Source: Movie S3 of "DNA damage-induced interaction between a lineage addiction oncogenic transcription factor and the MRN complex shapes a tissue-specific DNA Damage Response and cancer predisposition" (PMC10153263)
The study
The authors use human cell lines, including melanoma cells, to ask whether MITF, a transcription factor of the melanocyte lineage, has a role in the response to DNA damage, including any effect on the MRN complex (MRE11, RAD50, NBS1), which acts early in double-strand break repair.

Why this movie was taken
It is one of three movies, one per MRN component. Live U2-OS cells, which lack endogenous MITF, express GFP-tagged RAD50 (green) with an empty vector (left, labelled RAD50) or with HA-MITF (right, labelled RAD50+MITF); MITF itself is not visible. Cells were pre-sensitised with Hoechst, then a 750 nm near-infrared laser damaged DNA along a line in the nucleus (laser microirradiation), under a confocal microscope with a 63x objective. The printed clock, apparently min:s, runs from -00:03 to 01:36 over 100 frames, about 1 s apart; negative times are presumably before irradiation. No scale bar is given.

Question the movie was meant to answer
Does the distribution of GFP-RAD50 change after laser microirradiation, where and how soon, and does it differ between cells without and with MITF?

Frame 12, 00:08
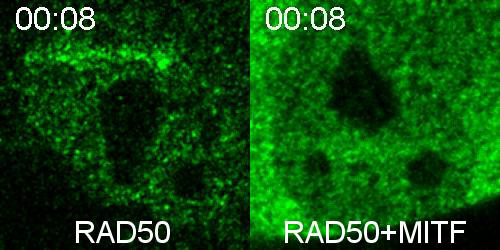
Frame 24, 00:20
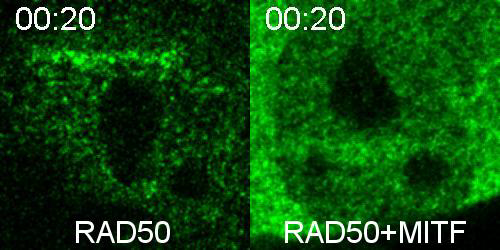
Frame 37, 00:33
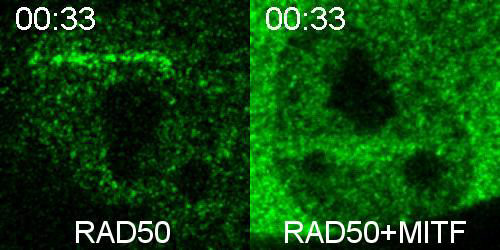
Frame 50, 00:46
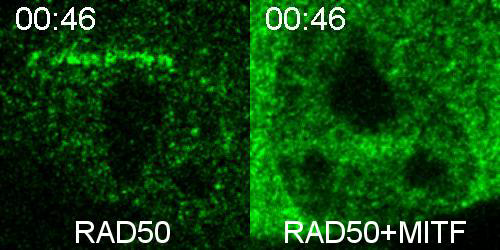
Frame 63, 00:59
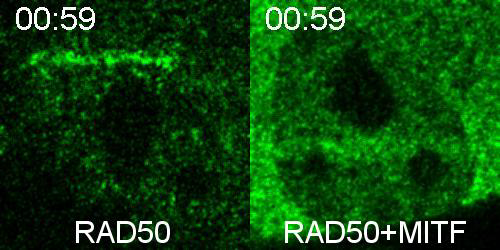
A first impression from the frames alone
The damage line holds its brightness while the free nuclear RAD50 pool fades, so the plateau may hide continuing recruitment or slow exchange. Seen: from about 00:15-00:20 the control line looks steady, while the nucleoplasm around it keeps dimming (the notes estimate about 60% nuclear loss by the end). Inference: imaging light should bleach bound and free GFP at about the same rate. If the fading is bleaching, a constant line means that net RAD50 binding continues, and a bleach-corrected curve would still be rising. If exchange were fast, a line in balance with the pool should fade with it. The alternatives are that RAD50 leaves the free pool without bleaching, that binding is slow to exchange and bleaches less than expected, or that the line is clipped at the top of the display. The MITF band's contrast also drifts upward (about 1.5 to 1.7) as its flanks dim. This weakens the simple reading of balanced binding and release after 20 seconds, and it affects any comparison of plateaus between the two cells.

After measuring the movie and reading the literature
Steady damage line cannot be trusted here
In one control cell the laser-damage line looks constant while the nucleus fades, but the movie frames appear to be individually re-brightened to a peak lying on that line, so steady brightness is not evidence of steady protein; the rising line-to-nucleus ratio that survives is already plotted in the paper.

What cannot be tested comes first: there are no raw intensities, one cell per condition, no unirradiated nucleus and no FRAP.

GFP-RAD50 gathers on the laser line within seconds. In the control cell the displayed line then changes by only -6 %/min after 20 s while the nucleoplasm falls by 38 %/min, a 60% loss by the end. In the MITF cell the line is not constant: it fades as fast as the cytoplasm (-9 and -10 %/min).

The control line's steadiness cannot be taken as steady protein. The frame maximum is 255 in 100 of 100 control frames although the mean falls by over a third, and the brightest pixel lies on the line in 90 of 90 frames from about 7 s. Each panel flickers as a whole, independently of the other, and late MITF frames have 1.45-fold more noise per unit signal. These point to frame-by-frame stretching. A simulation at the same geometry shows that such stretching displays a 30% raw fall as 5-10%, but displays a constant line almost identically. Display constancy thus decides nothing. Against this reading, pure maximum scaling would flicker 6-11% rather than the observed 3.2%, the MITF maximum reaches 255 in only 44 of 100 frames, and control-panel noise estimates of gain disagree, from flat to +27%.

Ratios within a frame escape the problem. Line/nucleoplasm rises after 20 s in both cells (+31 and +15 %/min), though in control it is nearly flat after 60 s; the ratio also rises in 4 of 4 MRE11 and NBS1 panels. The reader was right that the 20 s plateau is not a plateau relative to the pool. Against cytoplasm, however, the line is level or falling. Continued binding, slow exchange and separate loss of the nuclear pool all remain possible. Early on, control nuclear signal is conserved relative to cytoplasm, as transfer to the line predicts; later a fifth is lost, which it does not.

The paper already plots the gain-free ratio for RAD50 (Fig 3E). For GFP-MITF it splits stripe from nucleus and says the ratio rises mainly because the nucleus fades (Fig 4I, S3F). Dividing by nuclear fluorescence is standard, and NBS1 exchange at damage has been measured by FRAP. 

Verdict: some per-frame stretching is about 88% likely, and a concealed raw line decline of 15% or more about 60%. The ratio is in the source paper; the binding mechanism is untested.

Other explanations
1. Net RAD50 binding continues to 95 s (first reader). For: line/pool +31 %/min after 20 s (control) and +15 (MITF); published control mean ratio rises to about 80 s. Against: control ratio nearly flat after 60 s (+7+-8); line/cytoplasm level or falling (-4+-2, then -25+-5 after 60 s; MITF 0+-1). Cytoplasm may be replenished from outside the field. About 25%.
2. Slow exchange: bound GFP stays while the free pool is lost. For: ratio rises with level line/cytoplasm; NBS1 FRAP shows binding at foci distinct from free diffusion. Against: the bound GFP is scanned as well; needs FRAP, not available. About 35%.
3. Depletion of the pool into the line. For: control nuclear total relative to cytoplasm stays 1.03, 1.03, 0.98 to about 30 s while the line gains. Against: it then falls to 0.78 (MITF 0.86), so in-plane transfer cannot explain the late loss. Likely early only.
4. Export, degradation or faster nuclear bleaching: fits the fall of pool/cytoplasm (control 1.24 to 0.79, MITF 0.59 to 0.50). Not separable.
5. Clipping of the line: 1-2% of pixels, too few alone.
6. Laser flicker instead of scaling: could give common flicker at the observed size, but not the pinned maxima.

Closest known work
Nearest: PMC10153263 (opened), Fig 4I/S3F: the same stripe-holds/nucleus-fades split for GFP-MITF, and Fig 3E the RAD50 ratio. What is left: the RAD50 split itself, which this movie cannot give because of scaling, and the warning about display scaling. PMC6284507 (opened by passages): standard recruitment analysis divides by nuclear fluorescence to correct bleaching; PARG/PCNA/PARP1, not MRN. PMC3582506 (opened by passages): NBS1-GFP FRAP at ion-induced foci, two binding modes; NBS1, not RAD50, different damage. PMC8495703 (opened by passages): EGFP-MRE11 at laser sites, peak near 100 s then decrease without RecQL4. PMC6082579 (not opened): NBS1/MRE11 diffusion model.

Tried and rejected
Fixed display scale: disfavoured, but pure max-scaling over-predicts flicker. Saturated line: only 1-2% of pixels. In-plane mass balance: holds to about 30 s in control, fails later. Noise-based gain in the control panel: inconsistent between estimators (flat, +12%, +27%). Correcting the control line by a single gain figure (my earlier 25-40%) is withdrawn as too firm. Pre-irradiation bleaching rate: only 3-4 frames. Simulated constant line under scaling looks like the data too, so display constancy decides nothing.

